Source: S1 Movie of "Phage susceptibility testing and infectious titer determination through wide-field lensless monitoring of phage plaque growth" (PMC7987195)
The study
The authors build a lensless imager, in which a culture dish sits directly on a large camera sensor inside an incubator, and test whether it can follow phage acting on bacteria in agar, a test normally read by eye after overnight incubation.

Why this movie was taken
It is the main recording for plaque detection, counting and growth measurements. Staphylococcus aureus strain Laus102 and the lytic phage vB_SauM_2002 are mixed in a single layer of soft agar, covered with silicone oil against drying, and kept at 37°C. There is no stain or fluorescent marker: green light (518 nm) from above passes through the sample, and grey level shows transmitted light. Dense bacterial lawn looks dark; areas of lysis (plaques) look bright. Single panel; the sensor is 22.3 × 14.9 mm. The printed clock (h:min:s) runs from 00:00:00 to 21:50:00, about 10 min per frame. Scale bar 1 mm. The paper does not identify the dark streak at upper left in the first frame.

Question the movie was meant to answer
Does the phage lyse this strain, and if so, when and where do plaques appear, how many are there, and how does their size change over time?

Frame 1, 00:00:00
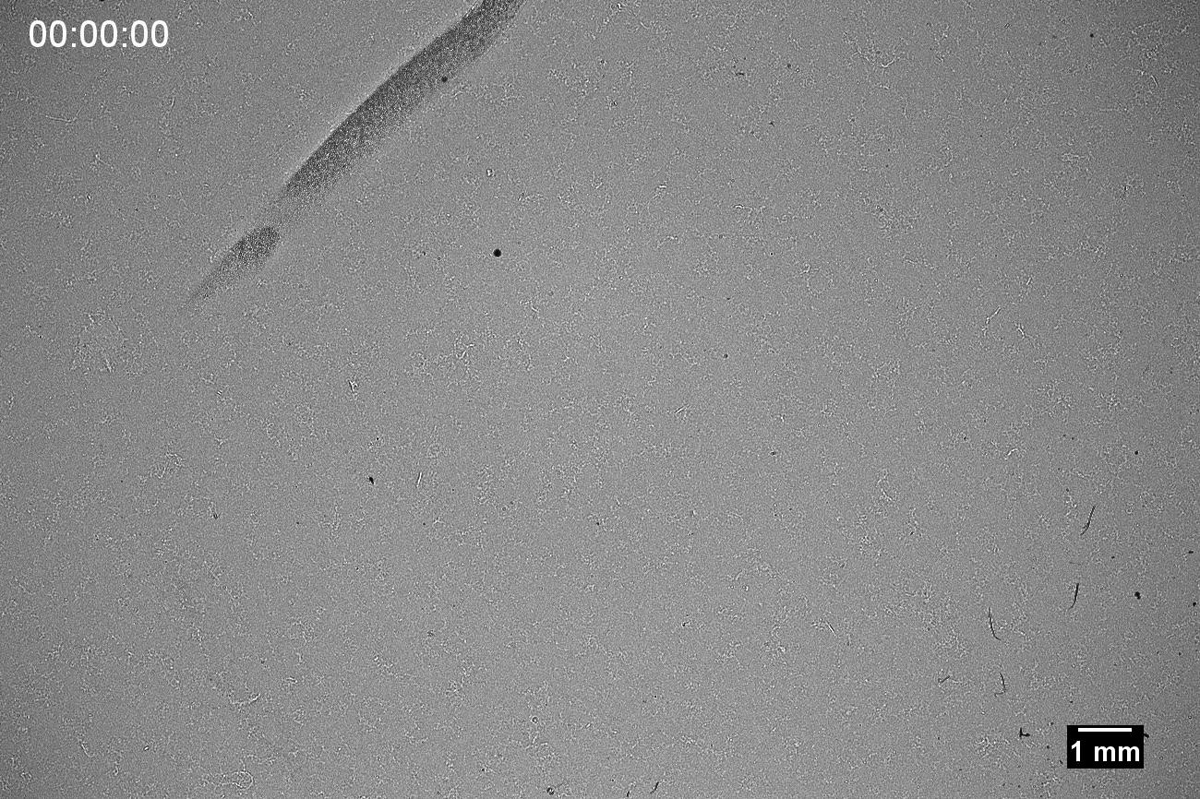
Two populations share this gel: *Staphylococcus aureus*, a non-motile coccus that grows into a lawn of tiny colonies fixed in soft agar, and vB_SauM_2002, a phage that can reproduce only inside a bacterial cell. In related staphylococcal myophages, the particle binds teichoic acids on the cell wall, injects its DNA, and finally releases progeny by bursting the cell with a holin and an endolysin. Those progeny diffuse a short way through the agar and infect neighbours, so one founding infection becomes a spreading plaque. It is a race, because phage production usually falters once the bacteria run short of nutrients and stop growing. The experiment asks whether this strain is lysed, and where, when and how far; each plaque should report about one infectious particle.

At time zero the bacteria are still too sparse to absorb or scatter much light. The agar transmits almost evenly, with no dark lawn and no bright clearings, but this cannot yet show susceptibility: infection could be under way unseen, since a plaque needs a lawn to contrast with. Single cocci, about 1 µm wide, are not resolved, so the fine mottling is probably gel texture. The dark streak is unidentified; it is unlikely to be growth this early, and may be condensation.

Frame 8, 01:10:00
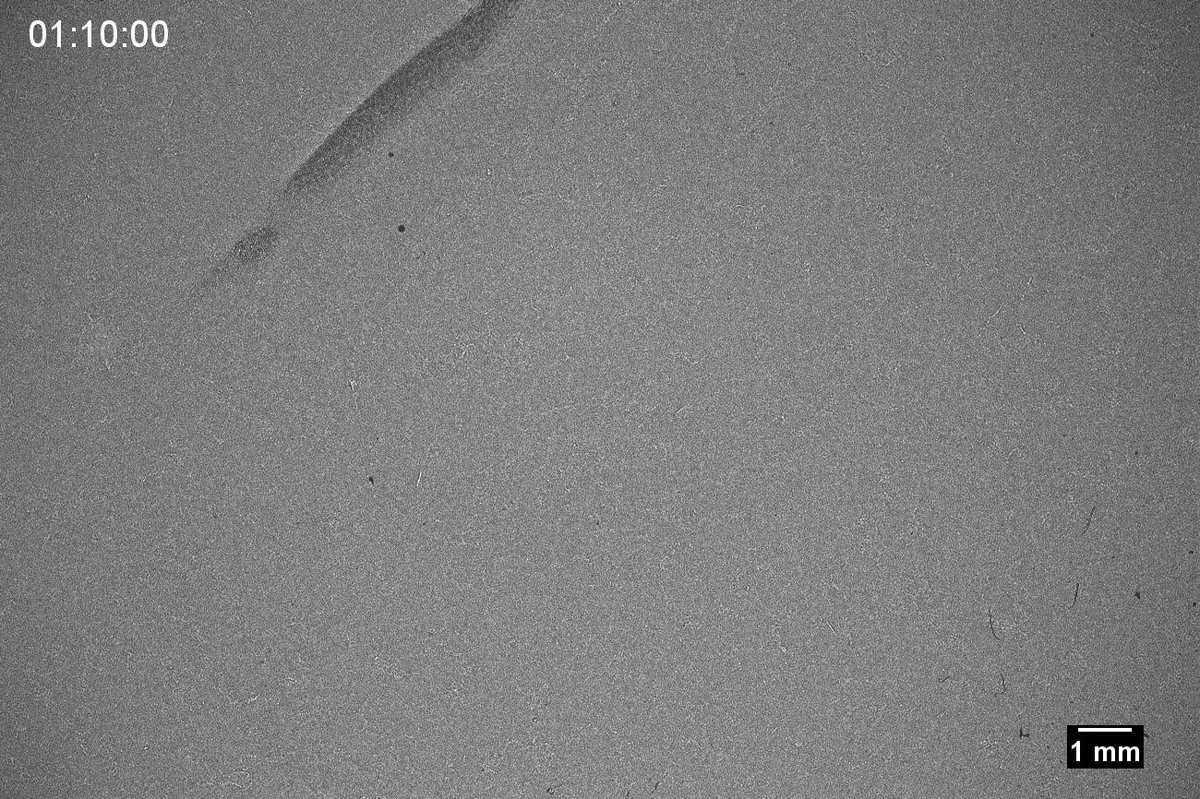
The bacteria have probably left lag phase and begun dividing, so the lawn is starting to form. The gel loses about a tenth of its transmitted light, slowly at first and faster towards the end of the interval, and its coarse mottling gives way to a fine, even grain. Fixed fibres and the drifting round specks lose contrast too, as expected if many tiny scatterers now diffuse the light. At 37°C, *S. aureus* typically doubles in about half an hour, so each trapped founder may have become a cluster of a few cells: enough to scatter light together, still too small to resolve. Gel warming or lamp drift could contribute to the dimming.

No plaque is visible. In related phages one infection cycle takes under an hour, so first bursts may already have happened, but the lost cells would hardly alter so thin a lawn. Susceptibility remains unanswered.

The streak does not thicken, which argues against bacterial growth in it. It loses contrast alongside the fibres, so the lawn's scattering could explain its fading, and its nature stays open. The specks glide through the field, so they are not colonies fixed in agar; they may be bubbles or droplets in the oil.

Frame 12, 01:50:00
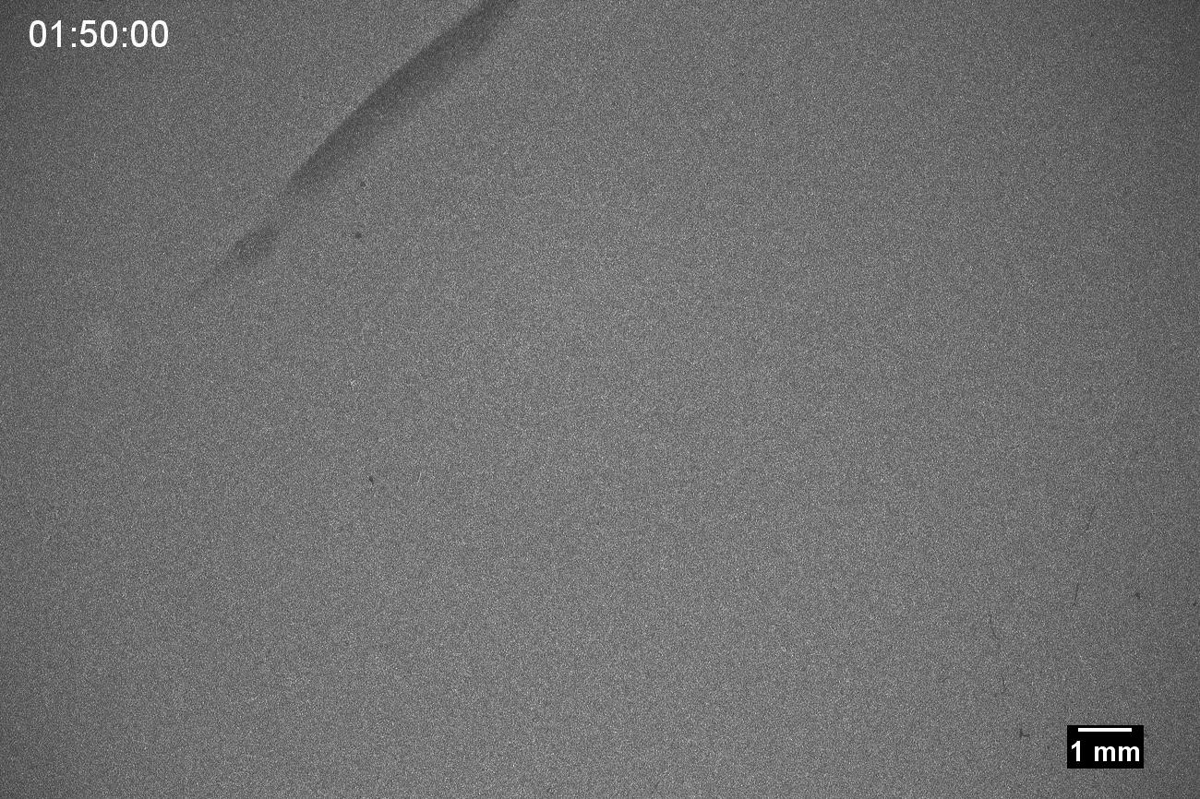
The staphylococci are now multiplying fast throughout the gel, building the lawn almost uniformly. The gel loses another tenth of its light in 40 minutes, as much as in the whole of the previous 70, while fixed fibres and the drifting specks sink into the haze. This acceleration, which suits exponential growth, supports bacteria over lamp drift. So does the loss of contrast: a dimmer lamp would darken the view but leave those objects' relative contrast intact, whereas dividing cells scatter light and blur whatever is seen through them. Typical growth rates would allow about one further doubling in these 40 minutes, and the even darkening suggests most founders are still uninfected.

No expanding clearing is visible. The faint pale patch beyond the lower end of the streak was already there before any lawn and has not grown, so it is not a plaque. The phage may have finished a cycle or two, but any killed zones are probably too small, in too thin a lawn, to show.

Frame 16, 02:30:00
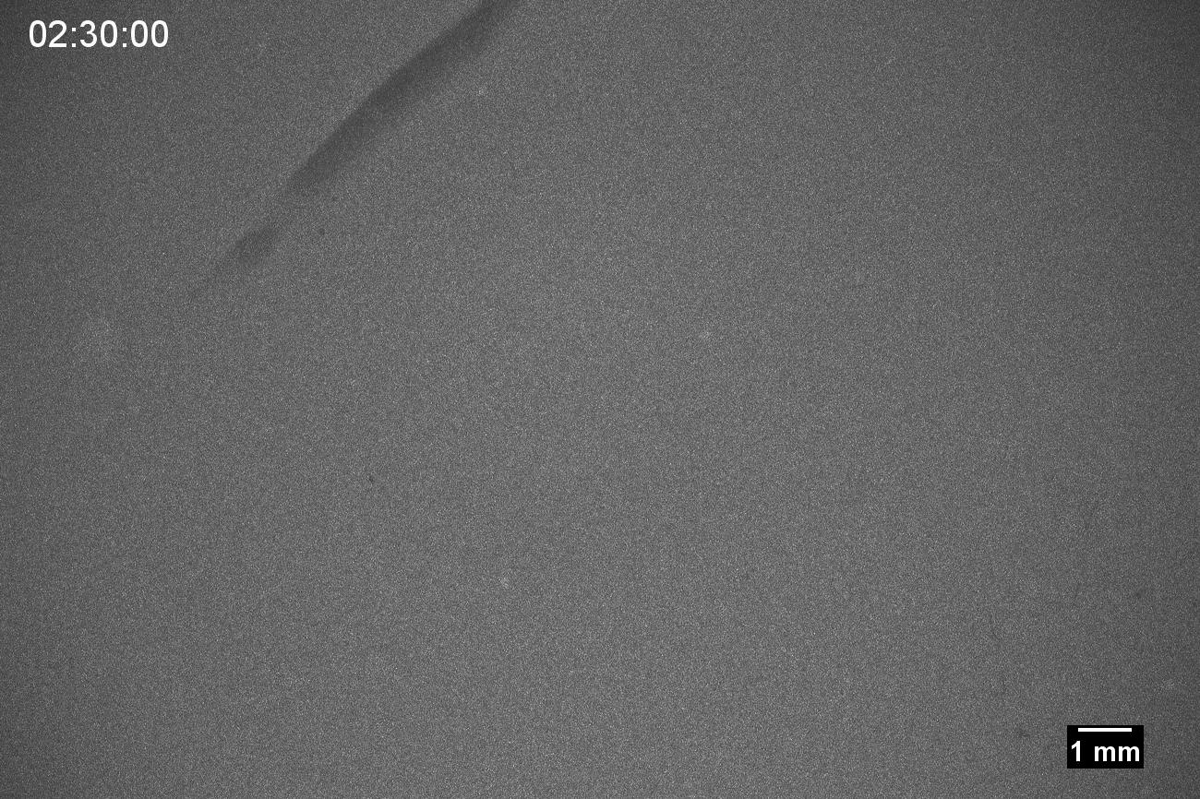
The phage is probably making its first visible mark: a few pale, rounded spots about 0.2 mm across, scattered and well separated, now stand out from the lawn. At least one was already faint at the same place ten minutes earlier and has since gained contrast, so it is neither flicker nor one of the drifting specks, which are dark.

If these are plaques, each should trace back to one infected cell or small cluster, whose progeny have diffused outward and burst neighbours over perhaps two or three cycles. They appear now partly because the lawn has thickened: the uninfected staphylococci keep multiplying, the gel darkens further and the fixed fibres nearly vanish, so a pocket of lysed cells stays clear while its surroundings turn dark.

Lysis of this strain now looks likely, but steady outward growth must confirm it. The spots' uneven timing could reflect different adsorption times or depths in the gel.

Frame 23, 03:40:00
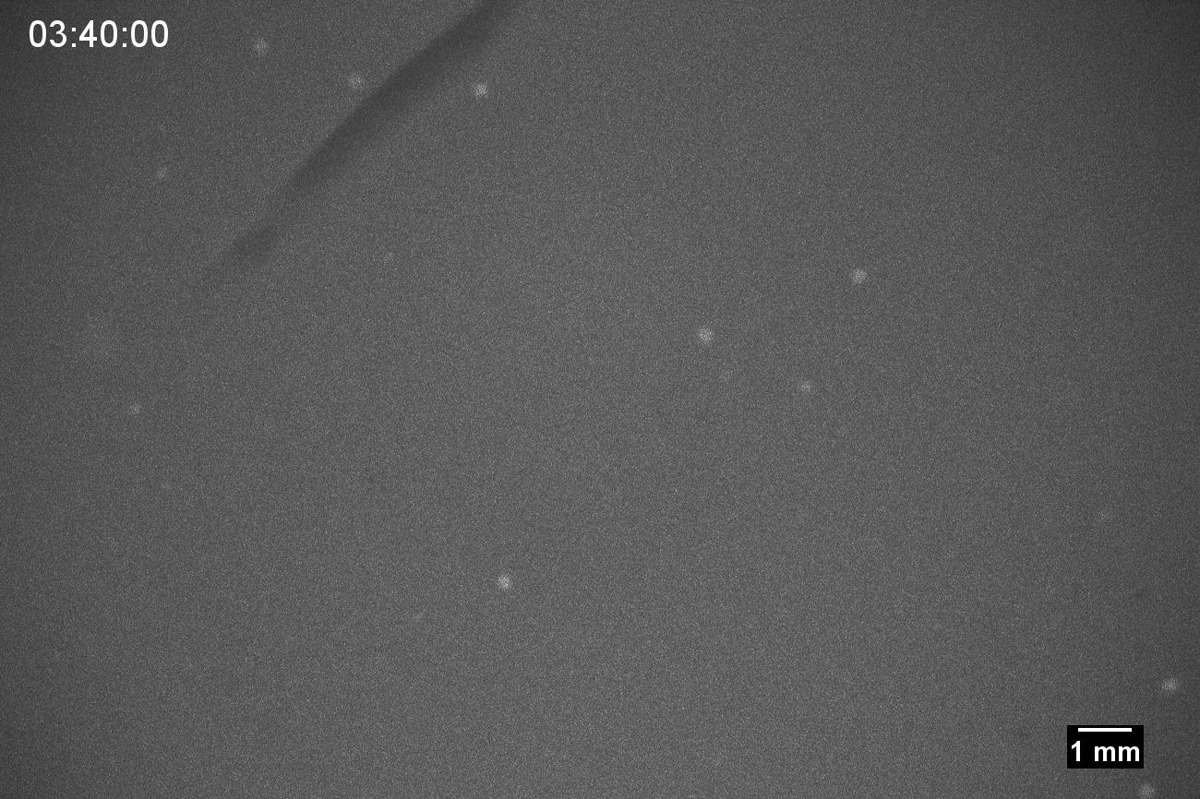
The phage is lysing this strain: about a dozen clearings now mark separate infection centres. The spots seen at 02:30 have stayed in place, brightened steadily and widened from roughly 0.2 to nearly 0.3 mm, as expected if each burst seeds the neighbouring cells. Growth and persistence together make flicker or drifting debris unlikely. Part of the contrast comes from the surrounding lawn, which keeps darkening as uninfected staphylococci divide.

New clearings emerge one after another, and several remain barely visible. Most lie millimetres from older ones, whereas a phage would probably diffuse only a few tenths of a millimetre through agar in an hour. They are therefore probably independent founders that adsorbed later or had smaller early bursts, rather than offspring of the first plaques. The count is still rising, so a titer read now would be too low.

The clearings are still only modestly bright, perhaps because each spans part of the gel's depth, with intact lawn above or below.

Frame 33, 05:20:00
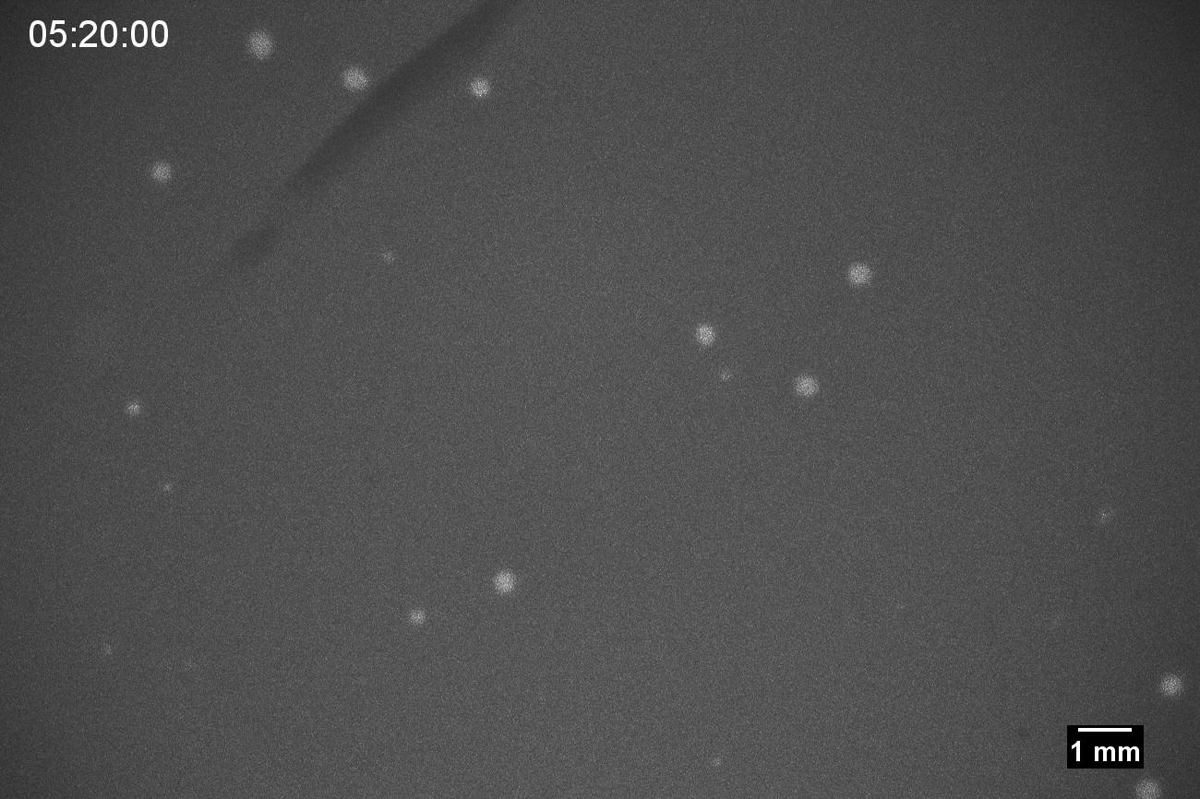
The phage is outrunning its host around each infection centre, and the steady growth confirms lysis. The larger plaques have widened from 0.2-0.3 mm to about 0.35-0.4 mm in 100 minutes, so their edges advance roughly 0.03-0.05 mm per hour. Probably, progeny diffuse a short way, infect the rim and burst it, cycle after cycle. Between plaques the lawn still darkens, so staphylococci are still dividing and can support phage production.

Plaques do not grow equally. One of the central three was among the faintest at 03:40 but now matches or slightly exceeds its older, brighter neighbour. Onset time alone therefore does not set size; local depth, burst size or bacterial clustering may matter, and blur from height above the sensor could add apparent width.

Most of the small clearings were already faintly present and have mainly gained contrast. A few more emerge, bringing the total to about twenty. Some late ones barely widen, perhaps because phage from a later start meets a denser, slowing lawn.

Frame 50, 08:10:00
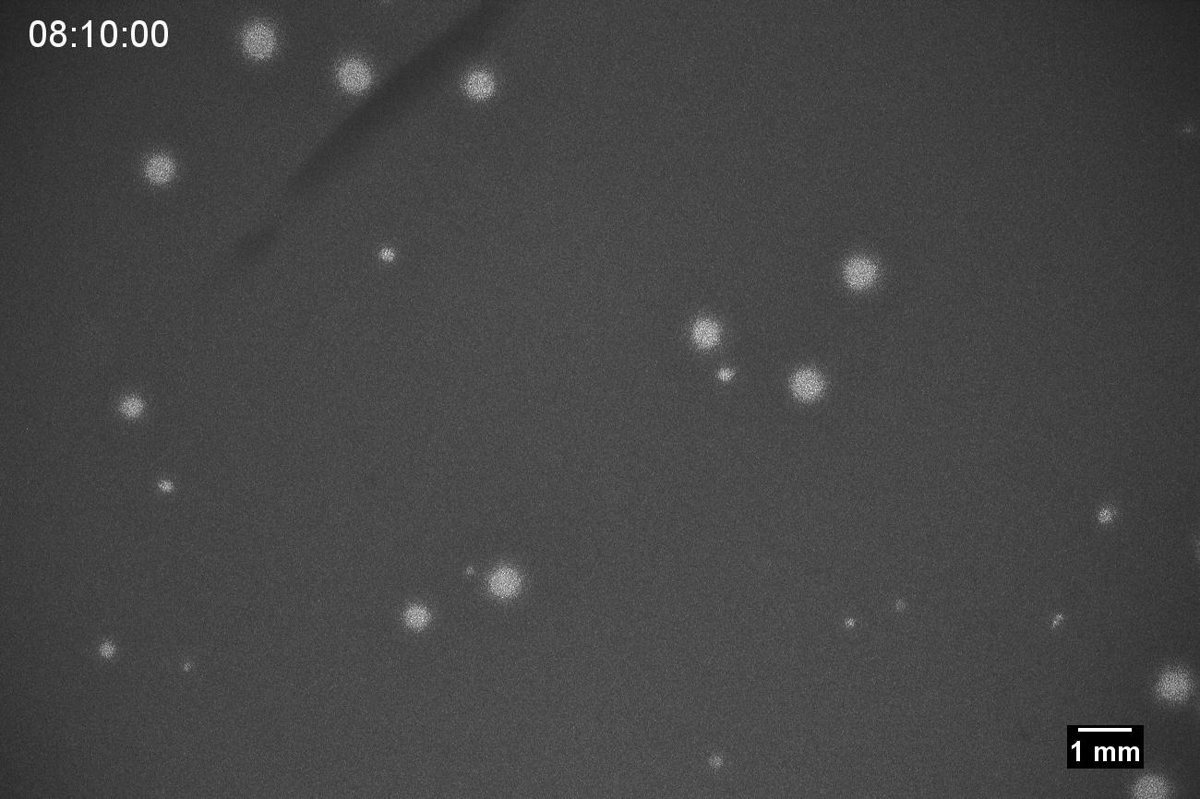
The phage is still winning territory hours after the first lysis, so staphylococci at the plaque rims must still be active enough to support its replication. The largest plaques widen steadily from about 0.4 to just over 0.6 mm, their edges advancing roughly 0.03–0.04 mm per hour: similar to before, or slightly slower. The lawn darkens more gently now, which suggests its growth is slowing, perhaps as nutrients or oxygen run down. Plaque growth has not stopped with it.

Several small plaques that barely widened before now sharpen and reach about 0.25 mm, so a later start delays a plaque but does not necessarily arrest it. A few others stay faint and tiny.

Detectable centres now number about twenty-five. One late plaque emerges at about 06:00, roughly 0.7 mm from a large one; an independent founder seems likelier, but escaped progeny could have seeded it. No plaques have merged, so they remain countable.

The strip of lawn enclosed by the three central plaques has become about 3% darker than lawn farther out, a difference absent at 05:20. Cells there may be growing denser because lysis has removed competitors for nutrients.

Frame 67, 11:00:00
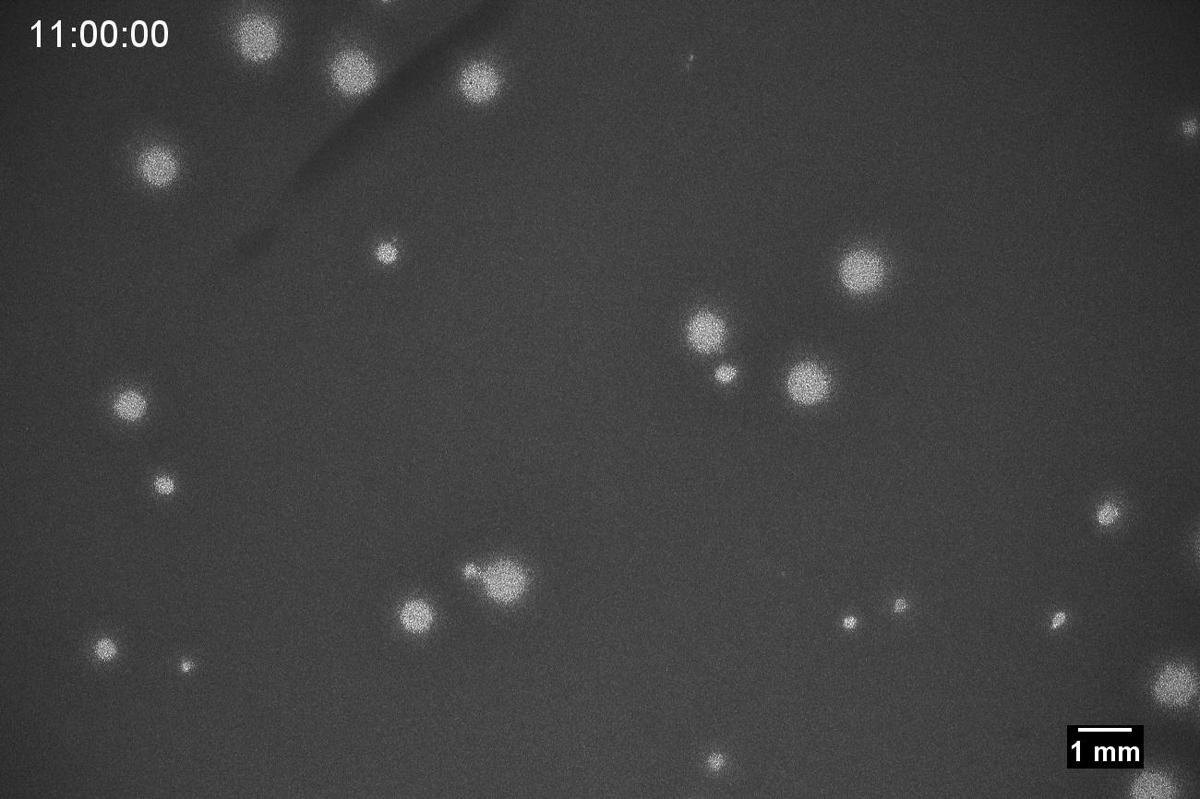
The phage is still lysing staphylococci eleven hours in, though its advance is slowing a little. The largest plaques widen from just over 0.6 to about 0.8 mm, so their edges move roughly 0.03 mm per hour. The lawn darkens by a further tenth or so, which means cells kept growing and rim cells could support replication; this darkening fades out in the last half hour, so growth is probably just now stopping.

The faint, tiny centres I noted at 08:10 were late, not arrested: they brighten, sharpen and widen too. A tiny double clearing appears far from any large plaque at about 08:40, and a lone pinpoint follows at about 10:00; both probably come from delayed founders rather than escaped progeny. Another pinpoint appears only about 0.2 mm from a small plaque, where escaped progeny are more plausible.

One small plaque now touches its large neighbour, as the lawn strip between them clears. Further merging would begin to hide separate founders. The other close pair remains distinct.

Lawn between the three central plaques is now about 5% darker than lawn farther away, as if survivors beside a clearing share more nutrients. Large plaques also have soft halos, perhaps where lysis is partial or reaches only some depths of the gel; oblique light through the gel's depth could add to them.

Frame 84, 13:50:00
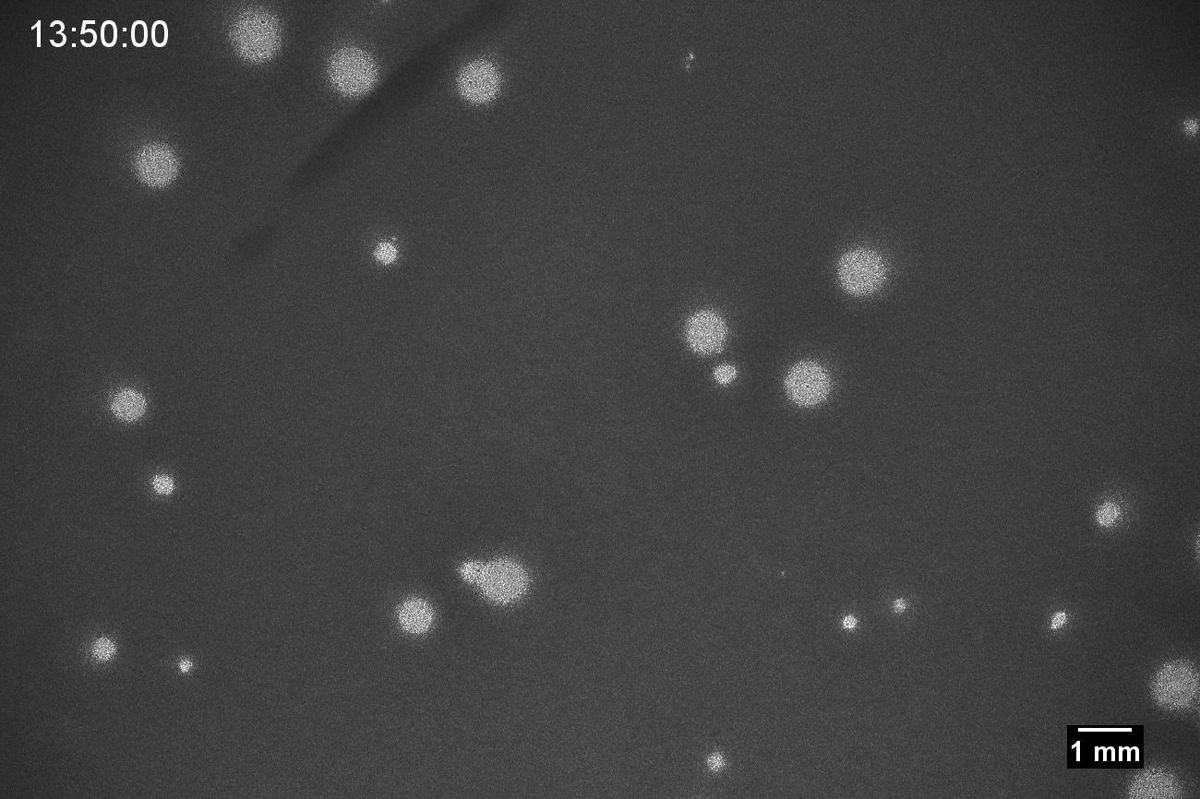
The lawn stopped growing at about 11:00, and the phage's advance slowed with it. Transmitted light through the lawn has not fallen at all since then, so the staphylococci have probably entered stationary phase. The largest plaques widen only from about 0.8 to 0.9 mm, so their edges now move roughly 0.015-0.02 mm per hour, just over half the earlier rate, and small plaques slow at the same time. Most phages cannot sustain productive infection in stationary-phase cells, so plaque size is limited by the time the host keeps growing (PMC3176204). Starved cells would be expected to give longer infection cycles and smaller bursts. Enough rim cells apparently still lyse; endolysin leaking from burst neighbours might add to the clearing.

The touching pair now shares a broad lysed bridge, and its smaller member widens more than isolated plaques of similar size, perhaps because phage reaches the strip between them from both sides. Its two lobes still reveal two founders. The other close pair remains distinct.

No clear new centre appears, though the pinpoints and the double spot keep gaining contrast, so the count is levelling off at just under thirty, edge-cut plaques included. A dark point about 0.05 mm across stands out inside one large plaque, and a second is emerging in another; they were not there in the clear gel at the start.

